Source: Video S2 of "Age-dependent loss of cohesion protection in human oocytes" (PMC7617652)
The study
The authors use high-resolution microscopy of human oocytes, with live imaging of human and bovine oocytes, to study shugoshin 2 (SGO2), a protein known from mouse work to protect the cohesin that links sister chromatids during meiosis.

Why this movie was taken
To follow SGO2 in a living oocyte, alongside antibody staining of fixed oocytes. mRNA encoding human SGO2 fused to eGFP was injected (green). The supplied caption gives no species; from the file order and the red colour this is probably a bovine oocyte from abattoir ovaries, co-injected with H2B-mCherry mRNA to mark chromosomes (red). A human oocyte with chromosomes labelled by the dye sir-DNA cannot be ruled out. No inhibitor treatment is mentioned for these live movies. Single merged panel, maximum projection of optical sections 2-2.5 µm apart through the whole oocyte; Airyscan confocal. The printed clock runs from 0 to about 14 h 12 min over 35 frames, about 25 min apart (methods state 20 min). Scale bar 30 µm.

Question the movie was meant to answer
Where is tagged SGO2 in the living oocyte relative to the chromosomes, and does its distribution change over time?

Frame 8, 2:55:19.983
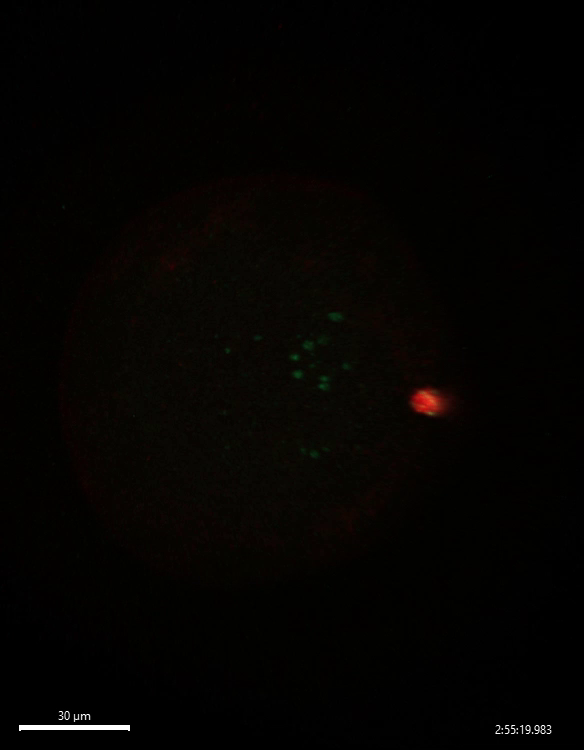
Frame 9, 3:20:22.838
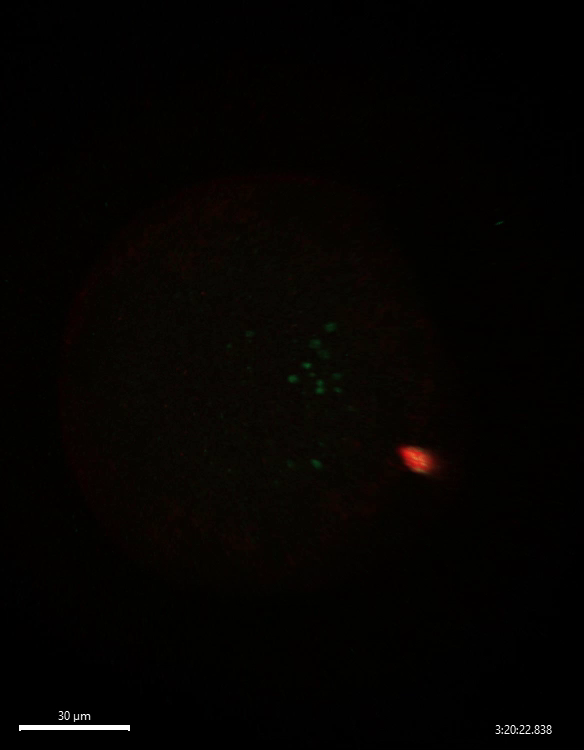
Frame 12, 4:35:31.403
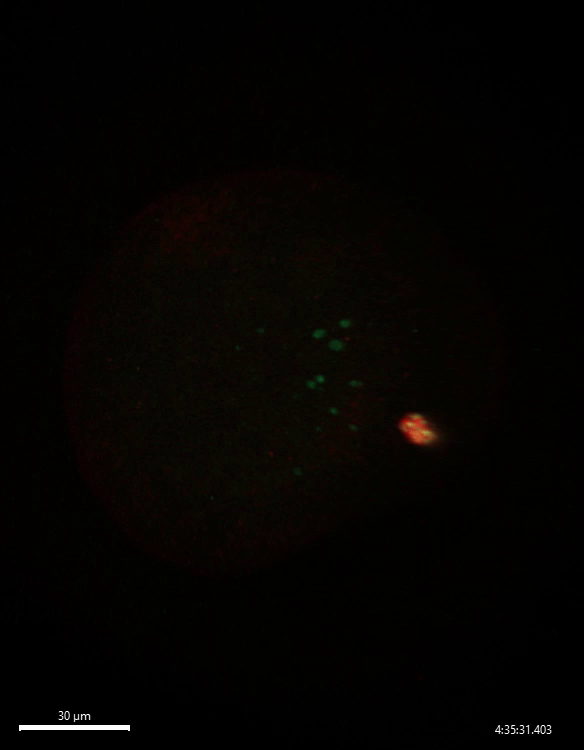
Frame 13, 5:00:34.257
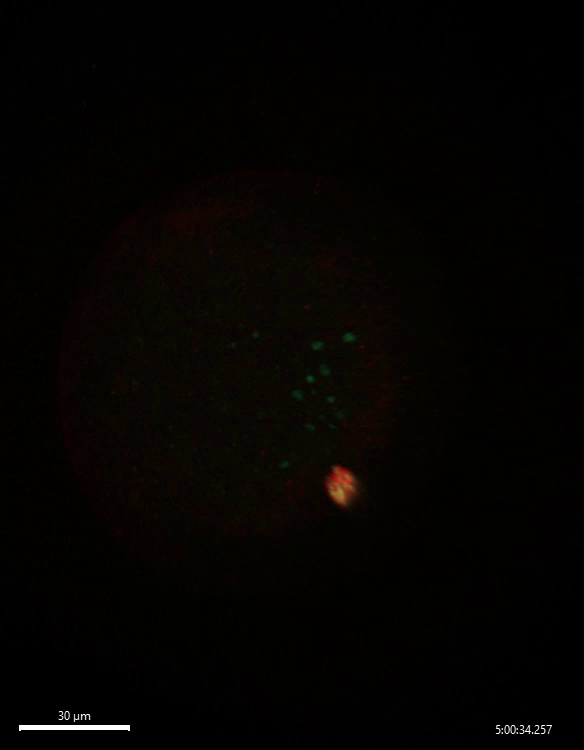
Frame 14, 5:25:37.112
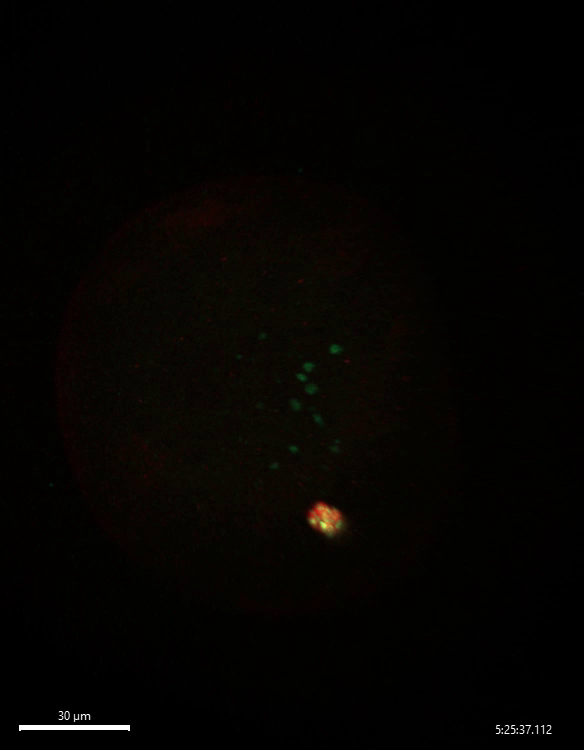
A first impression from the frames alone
The chromosomes run the same peripheral arc twice in the same rotational sense, joined by a fast, nearly straight return. Seen: from about 2:30 to 7:05 the chromosome set moves clockwise in the image, with reversals, from the flank to the lower periphery. Between about 8:20 and 9:36 it returns along a nearly straight chord at up to about 1 µm/min, ending near its starting sector. It then repeats the clockwise arc until about 13:21. Known: in mouse eggs, actin-driven flow and cortical actomyosin position the spindle. Inference: this could be a closed three-dimensional orbit in which the set stays near the cortex and passes over the near or far pole, so the apparent crossing of the interior is a projection effect. The dimmer, blurrier chromosomes at 7:55-9:11 fit a deeper passage. A real crossing of the cytoplasm is the alternative. Either would be unusual for a metaphase-like set that normally stays anchored. This is one oocyte, so the shared direction may be chance.

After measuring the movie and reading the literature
Egg's chromosomes loop around inside a wobbling oocyte
In one maturing oocyte the whole chromosome set drifted clockwise along one side, ran back in a straight line and drifted clockwise again, while the cell outline wobbled only during the first drift and the start of the return; the cause, and the route in depth, are unknown.

What cannot be decided comes first: depth and cause. The file is a maximum projection of one oocyte, with neither spindle nor actin labelled.

A maturing oocyte normally brings its chromosomes to the cortex and holds them there. Here the set roams for about eleven hours and no polar body is seen. The first reader's path is largely real. From frames 7 to 18 the set moves clockwise with reversals; from 21 to 25 it returns along a line from which it strays at most 1.5 µm; from 25 to 33 it moves clockwise again in 8 of 8 steps. But the return is not the fastest event, the set is not at the projected edge after frame 13, and the second arc joins the first track only in its later part.

The cell itself was also changing. During the first arc, and into the return, the right and lower outline swings with a sampled period near 100 min, possibly aliased. Chromosome steps follow the outline centroid in frames 9-22 (r about 0.8, none of 12 shifted comparisons as high), though a one-frame shorter window is less clear because the signal is periodic. During the second arc the outline is almost still and there is no coupling.

I tested whether this wobble explains the travel. It does not. Subtracting the cell centroid leaves the loop in place and removes most first-arc reversals (18° to 6°), so 17 of 19 arc steps are clockwise; the centroid itself nets less than 5 µm. This counts for directed movement, and against my own initial preference for shape-driven displacement. Nor did the oocyte roll: a red cortical patch stays put and most cytoplasmic foci barely shift.

Whether this is an orbit is open. Two arcs in one cell cannot establish a preferred direction. Chromosomes dim reversibly near the return while the foci change less, which fits greater depth, but they also loosen then. Travel over one cap and a passage through the interior both remain possible.

The other movie, the bovine oocyte of Figure S1D, keeps its set within about 8 by 3 µm in usable frames before anaphase. It differs perhaps in species, so it is contrast only. The paper discusses neither movement, and its live-imaging panels crop position away.

The nearest work opened is actin-driven spindle migration in mouse oocytes, with flow-driven positioning and soft-oocyte deformation alongside. What remains is a sideways loop, seen once, in an injected and visibly unstable oocyte. The original z-stack would settle the route; labelled actin and spindle in several oocytes would address the cause.

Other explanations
1. Persistent orbit near the cortex by one mechanism, all on one cap or over a pole. For: both arcs clockwise, 17 of 19 arc steps forward in the cell frame; reversible dimming. Against: only 2 arcs, different starts and ends, a return of opposite projected sense, no circulating foci. About 0.2.
2. Crossing the interior as the main event. For: straightness 1.00, minimum r/R 0.34. Against: the projection cannot show depth. About 0.15.
3. Rolling or stage drift of the whole cell. Against: patch and foci. Below 0.03; turning of a local region is not excluded.
4. Failed anaphase at 7:55-9:36. For: chromosomes loosen, SGO2/chromosome ratio 0.72 to 0.43 then recovers. Against: no second set seen. About 0.03.
5. Splicing or mis-tracking. Against: one set in all 35 frames, no duplicate frames. Below 0.02.

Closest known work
Nearest opened: PMC6959240 (passages read), actin-driven biphasic spindle migration in mouse oocytes; a first phase earlier modelled as random walk, then fast streaming-driven movement to the cortex. Same: the spindle with its chromosomes is moved by internal forces with slow and fast phases. Left as new: repeated sideways travel with a return.
PMC8448345 (passages read): cortical flows push mouse chromosomes to the polar cortex and reverse at anaphase. No circumferential excursion in the passages read.
PMC7125192 (passages read): extra-soft mouse oocytes deform and misalign chromosomes; their deformations are stable over 1.5 h, unlike here.
PMC6264906 (passages read): starfish contraction waves drive flow, and particles return to their start; this fits the oscillation, not the net travel.
PMC5636809: search opening only.
Ten title/abstract searches found no such loop; coverage is limited.

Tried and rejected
Whole-cell roll: rejected. Shape oscillation as the driver of net travel: rejected by a check, and my first version that gave it that role is narrowed. Bulge direction: not claimed, because 25-min sampling can alias it. Green/red ratio as depth gauge: changes with SGO2 loading. Foci as flow tracers: unreliable at 20-24 and 26-27. Automatic S1 cell outlines fail in dim frames. Matching S2 frames to Figure 1E: no clear match.

